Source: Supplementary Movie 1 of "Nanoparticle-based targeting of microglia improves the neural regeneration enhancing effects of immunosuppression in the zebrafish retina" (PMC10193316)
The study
In living, anaesthetised zebrafish larvae, rod photoreceptors carrying the enzyme nitroreductase can be killed by adding the prodrug metronidazole. The authors film microglia/macrophages with or without rod ablation, and with or without the immunosuppressant dexamethasone given afterwards.

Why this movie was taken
It is the untreated control of four conditions: no metronidazole, so rods are not ablated, and no dexamethasone. Yellow is YFP-nitroreductase in rods (rho promoter); cyan is a display colour for membrane-targeted tdTomato in microglia/macrophages (mfap4.1 promoter). The inner nuclear layer lies to the right of the rods. Adaptive optics lattice light-sheet imaging of a larva about 5 to 7 days old (the paper gives the age inconsistently). One panel, 112 frames; no clock or scale bar is visible. Intervals across the dataset were 30 to 180 s; the value for this movie is not stated.

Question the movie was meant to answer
What are the shape, process activity, movement and position relative to the rods of microglia/macrophages in a retina without ablation or drug?

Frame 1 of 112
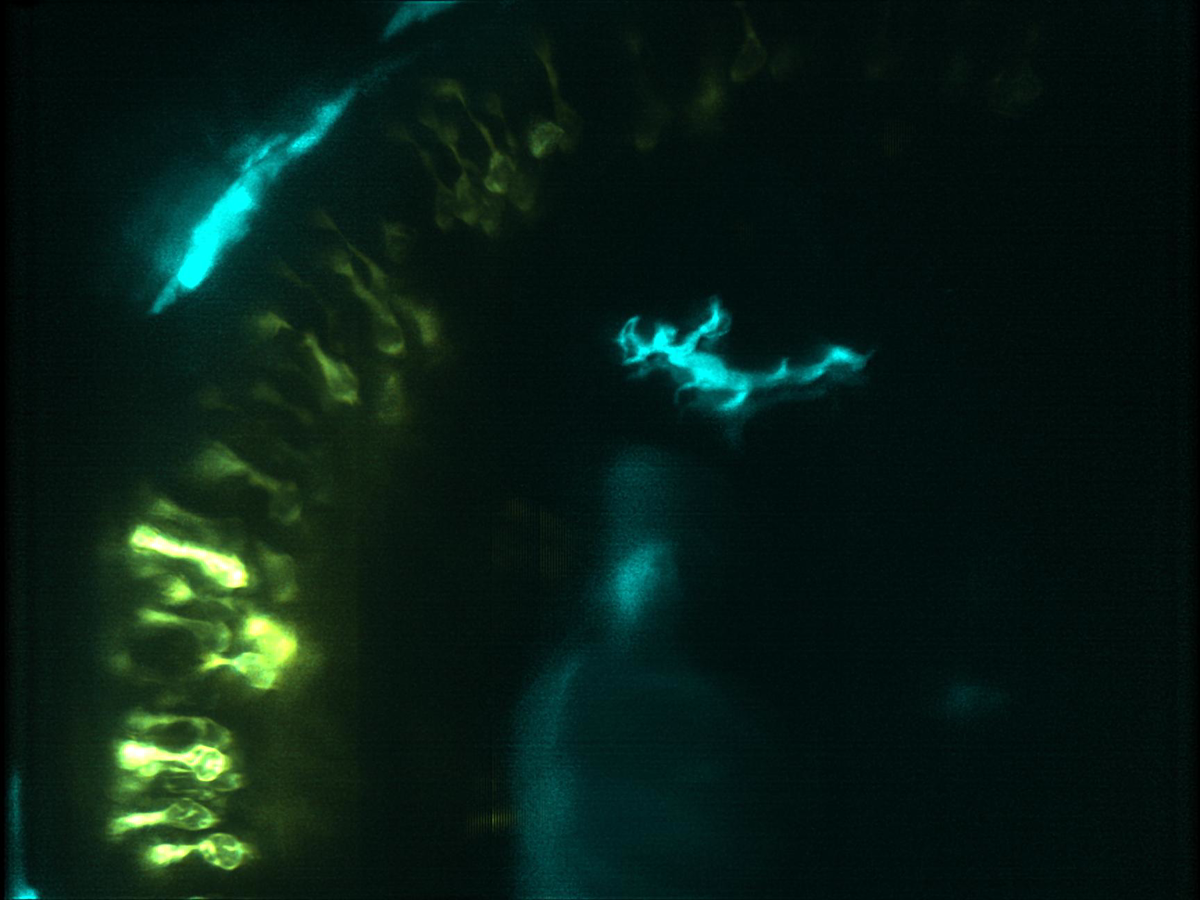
The rods stand side by side in the outer retina, each with its light-sensing end toward the outside of the eye and a slim stalk leading inward to a rounded cell body. They carry YFP-nitroreductase, which should be harmless here because no metronidazole is present to be converted into a toxin. Their outlines are intact, with no obvious fragmentation; brightness differs between rods, probably reflecting reporter expression and imaging depth rather than health.

Microglia are the retina's resident phagocytes. In the zebrafish brain they scan with thin, fast actin filopodia and slower, thicker branches that contain both actin and microtubules (PMC9674339), and dying neurons can draw them in. This control asks what they do without that cue or dexamethasone.

One mfap4.1-labelled cell lies well inward of the rods, probably in the inner retina. Its elongated body bears a long arm and several short, forked processes, a branched form consistent with surveillance, and none visibly touches a rod. A second labelled cell is smooth and stretched along the eye's outer margin, probably a macrophage confined between tissue layers outside the neural retina; only slivers of others show along the same edge. The hazy signal deeper in the eye cannot be assigned to a cell. Whether the processes are active, or the cells migrate, cannot be judged from one frame.

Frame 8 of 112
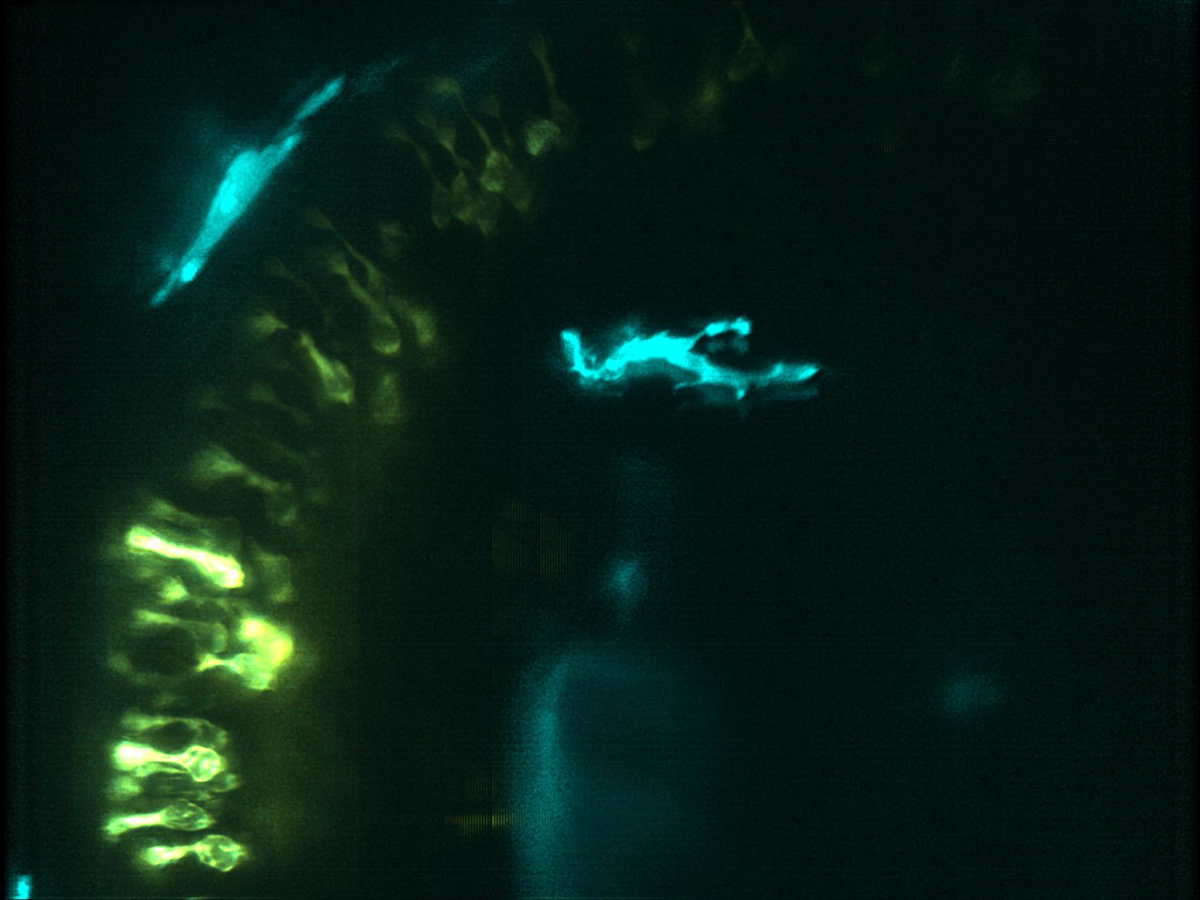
The inner microglial cell is both remodelling its processes and beginning to shift its body, so this retina's microglia are active without rod ablation. It first replaces the short forks on its rod-facing side with one thin process, which lengthens and keeps a forked tip. Only later does that process thicken as the bulk of the cell moves into it, while the opposite arm shortens. A branch that pointed outward swings back alongside the body.

This order, probe first and body second, suggests actin-driven protrusion followed by actomyosin contraction pulling the cell forward, although neither is labelled. The step points roughly toward the rods but stops well short of them, and they keep their shapes, so it looks more like patrolling than recruitment to a dying cell; one short step cannot settle that.

The cell at the eye's margin stays stretched out, but its thick central part shifts along its length, so it too is mobile within its narrow space. Farther along the same edge, part of another labelled cell rounds into view and slips out again, so several macrophages probably use this path.

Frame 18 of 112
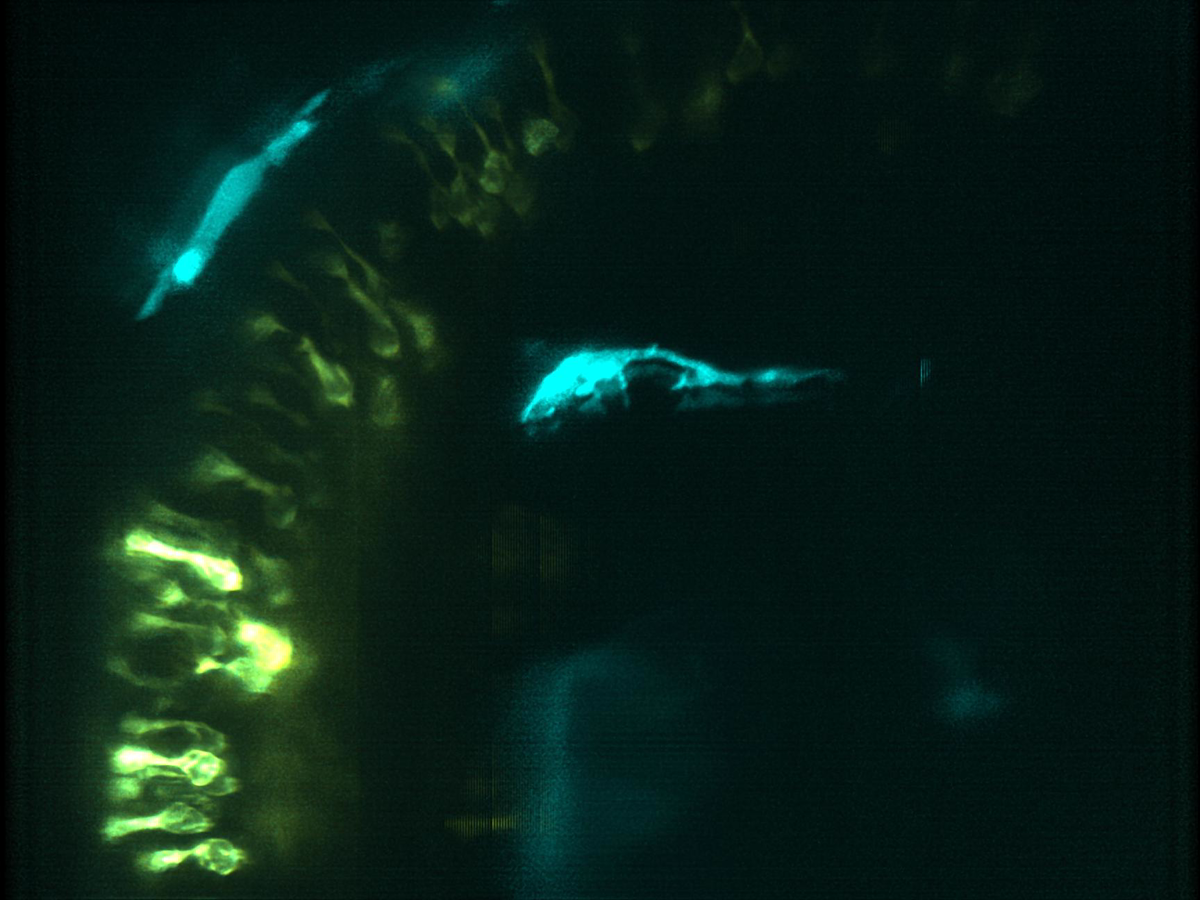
The inner microglial cell repeats its probe-then-follow cycle, taking a second step in roughly the same direction and strengthening that reading. Its hooked rod-facing process is replaced by a slender, fork-tipped one that reaches furthest toward the rods, then pulls back slightly as the cell's bulk flows into it. Meanwhile branches on the body's outward side retract, while short ones form on the opposite side, so the cell is still sampling as it becomes more polarised.

The long inward arm barely moves, and the body draws out into a thin strand behind the advancing mass. The rear is therefore probably still anchored, by adhesion or by being wedged between neurons, so the cell stretches and redistributes its contents more than it relocates.

The cell ends closer to the rods but without visible contact, and they remain intact, giving no sign of an injury cue. The marginal cell slides slowly along its layer: one tip advances, the other draws in.

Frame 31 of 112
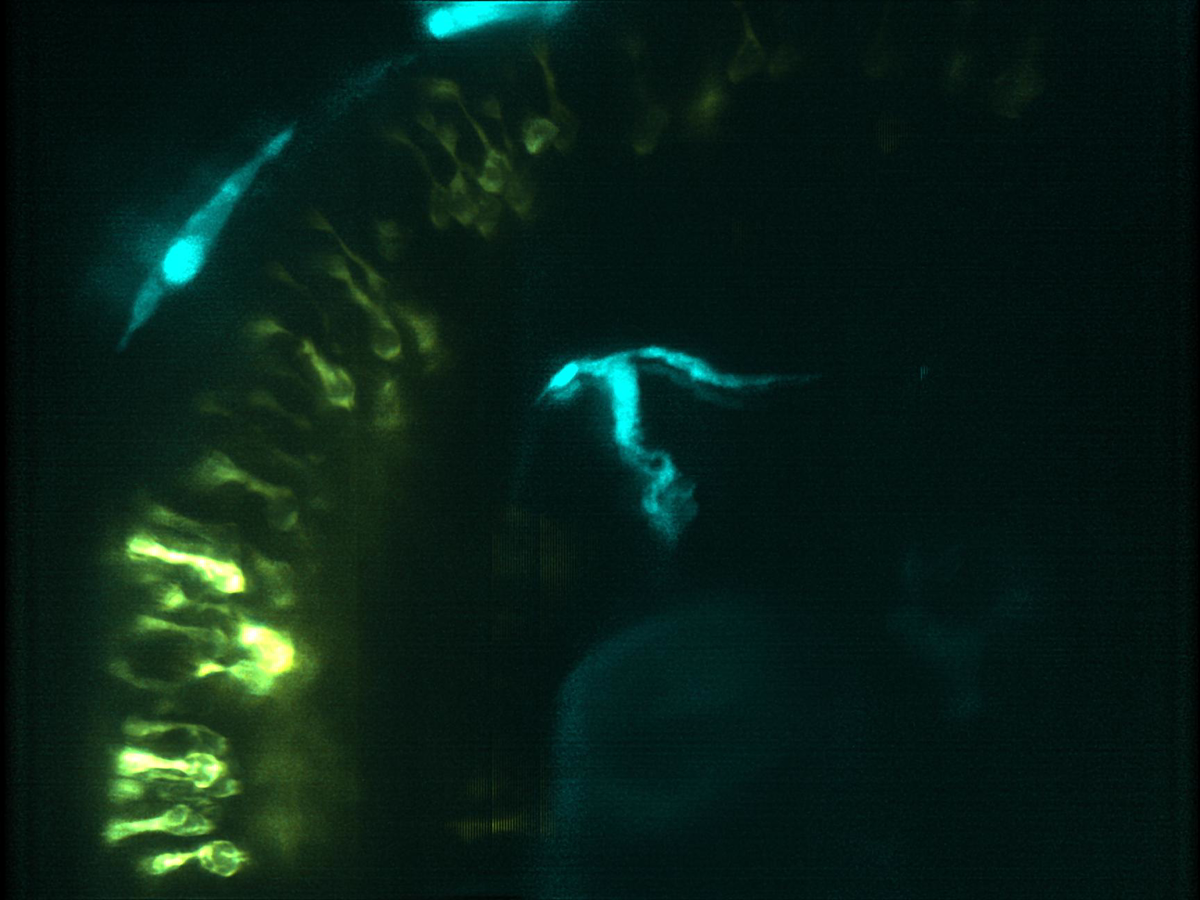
The inner microglial cell changes course, which favours patrolling over the steady approach to the rods its first two steps hinted at. A short side branch, already present on its body, grows quickly into a long process running roughly parallel to the rod layer. A blurred patch appears ahead of the branch and then joins it, so the ragged, ruffled tip probably led the way at a slightly different depth. The tip then nearly stalls while the shaft thickens, as the rod-facing process thins and draws back slightly. The cell is probably moving membrane and cytoplasm from the losing front into the winning one, as leukocytes elsewhere do when they choose between competing protrusions.

The tip folds into small loops, perhaps feeling around neurons or starting to engulf something, but no cargo is labelled. An unseen local cue could also have caused the turn. The inward arm mostly persists, so the cell's rear is not yet released.

The rods remain intact and untouched. At the eye's margin, the first cell keeps sliding along its layer, its bulk rounding up, and another labelled cell enters view at the opposite end of the visible edge, probably a macrophage on the same path.

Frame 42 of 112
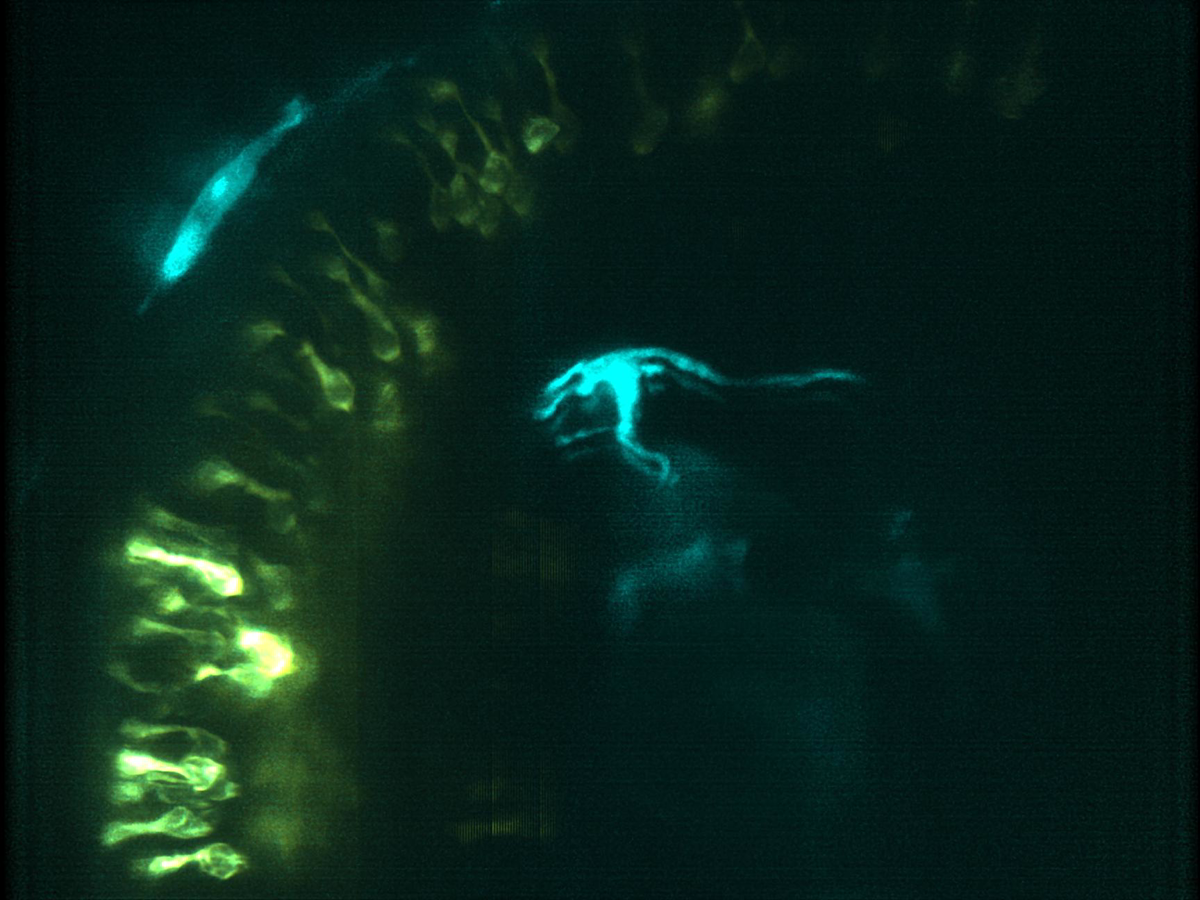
The inner microglial cell abandons the turn it had begun, so the side process I called the winning front proved a temporary probe. The cell first buds small branches from that process on its rod-facing side, and they lengthen into thin fingers. Then the ruffled tip shrinks to a slim hook, while the rod-facing end thickens and splits into several branches. The long inward arm also extends, briefly with a swollen tip. The cell body hardly relocates, so this is sampling in several directions at once, probably through local actin assembly without one dominant front. Since the tip withdraws without a visible rounded inclusion, engulfment looks less likely.

Some deeper haze resolves into blurred, branched shapes, perhaps another microglial cell. Contact avoidance between neighbours could explain the retraction, but no contact is visible.

The rods stay intact and untouched. The marginal macrophage repeatedly extends and retracts its leading tip, then reverses slightly along its layer; its neighbour leaves view early on, showing faster movement there.

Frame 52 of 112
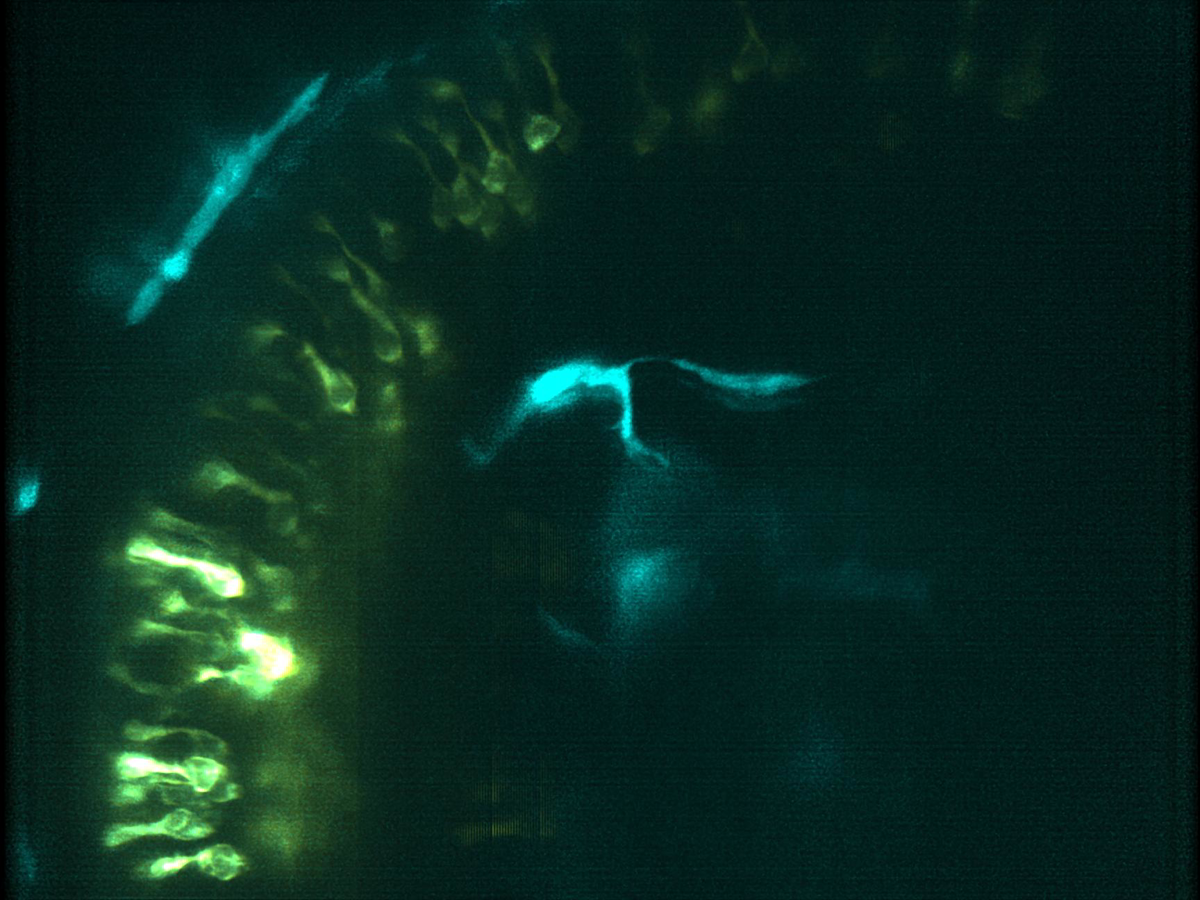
The inner microglial cell goes from sampling in many directions back to a single front, taking another step toward the rods. Its fingers first lengthen, then merge into a thick mass as the side process thins to a slender fork. A swollen tip appears ahead before its shaft becomes visible, probably because the shaft runs partly out of the imaged plane. Cytoplasm probably flows into this front under actomyosin contraction.

The inward arm briefly looks beaded, then its tip draws in. Material gathers along it while its link to the body narrows to a strand, so the rear may be loosening, but contraction and drag at a tight spot between neurons would look similar.

The process comes within about two thirds of a rod length of the nearest rod cell bodies, without visible contact, and they stay intact. Repeated rod-ward steps could mean a weak cue or simply an easy path through the tissue.

The blurred inner cell compacts, and a thin curved process appears beside it, pointing back at it. The process is probably its own, which would fit another microglia, but the two are never clearly joined. The marginal macrophage stretches thin, and others appear along the eye's edge.

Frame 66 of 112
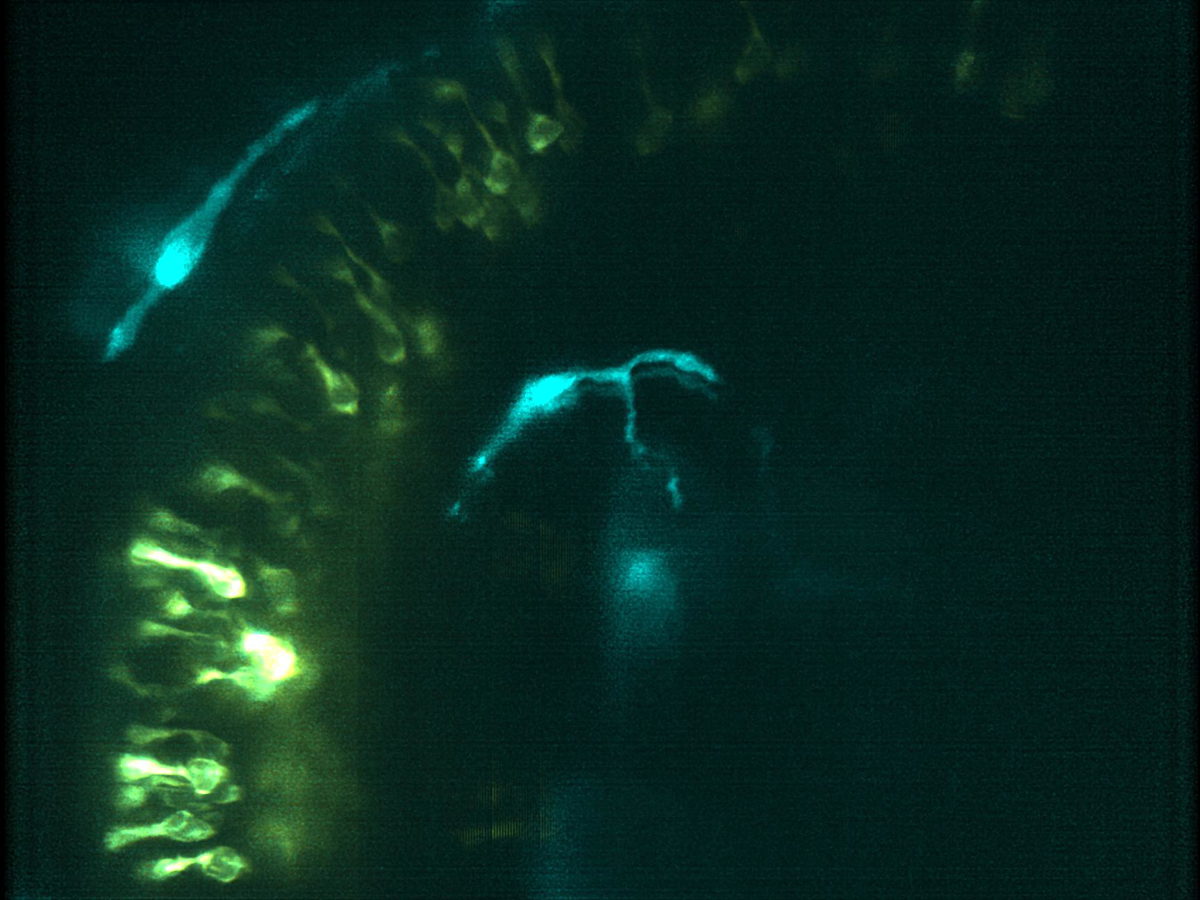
The inner microglial cell makes a close approach to the rods without engaging them, and now pulls in its rear. The rod-facing process fills out, and its tip flares into fingers that come within about a third of a rod length of the nearest visible rod, the closest so far. The fingers then collapse to a slim point, swell again, and extend a fine beaded tip. Such cycling probably reflects bursts of actin assembly and withdrawal, perhaps while testing gaps between neurons. The new tip bends alongside the rod layer rather than into it, and the rods stay intact, so a strong rod-derived cue looks less likely. The side process also loses its fork, then sends out a thin, beaded extension.

Behind, the inward arm shortens steadily and its narrow link to the body thickens, as if a weakened anchor lets contraction draw its contents forward. This supports the suspicion that this end was loosening. The main mass advances only slightly, so this is still mostly redistribution.

The marginal macrophage moves its bulk into its leading half, leaving a slender tail, while neighbours come and go along the eye's edge.

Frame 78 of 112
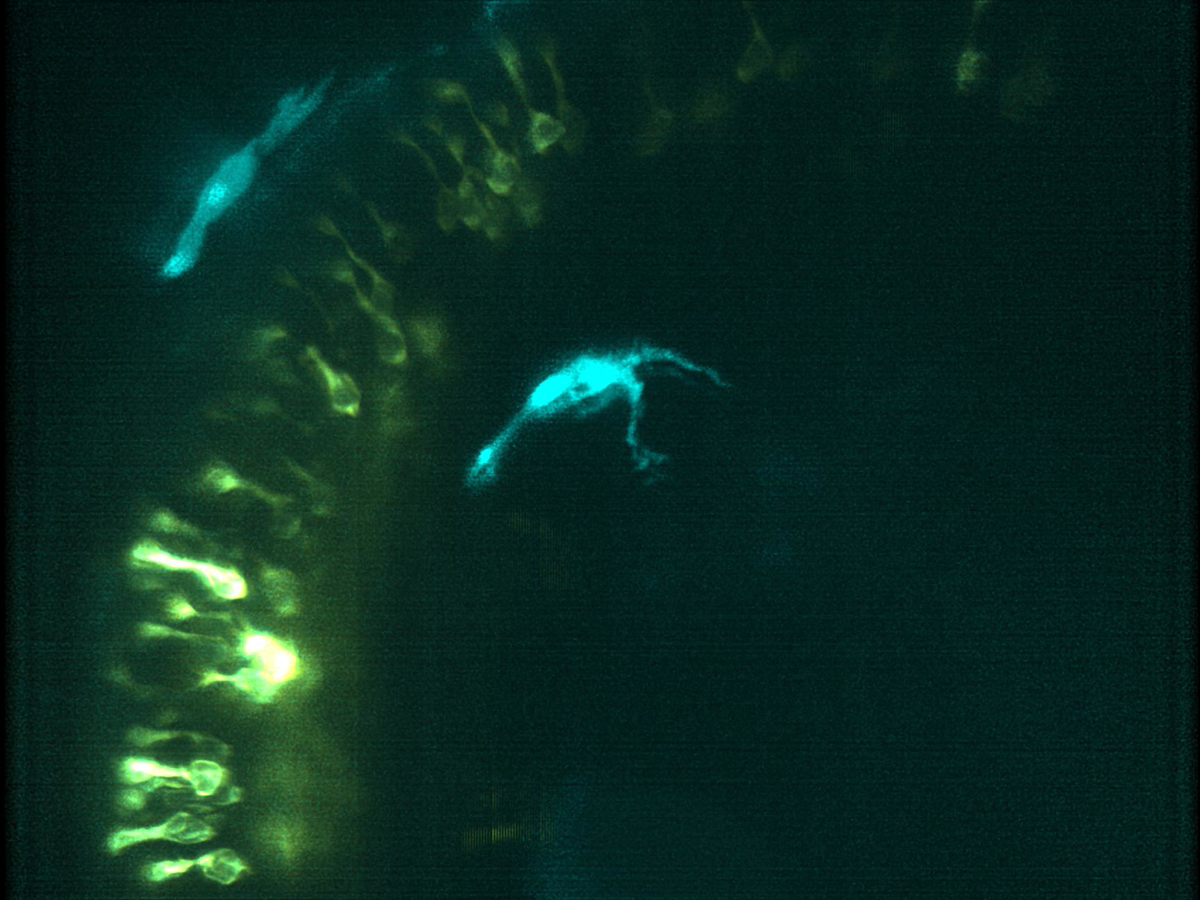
The inner microglial cell gathers its contents into its body while its processes keep sampling, so it stays active without advancing on the rods. The rod-facing tip flares into splayed fingers, then collapses to a short, blunt end that stays roughly half a rod length from the nearest rod. That resembles another failed probe, probably actin assembly followed by withdrawal. The side process also shortens, ending in a small fork.

The narrow link behind the main mass fills into a second swelling, which briefly raises a protrusion on its outward side. Meanwhile the inward arm thins, but its tip stays extended. I would therefore revise the last note: the rear is being emptied, probably by contraction, rather than clearly released.

The deeper, blurred cell fades away, most likely by moving out of the imaged plane. The marginal macrophage reverses: its former leading tip draws in, its bulk moves back along the layer, and its old tail broadens and frays, perhaps as a new front. The rods remain intact and untouched.

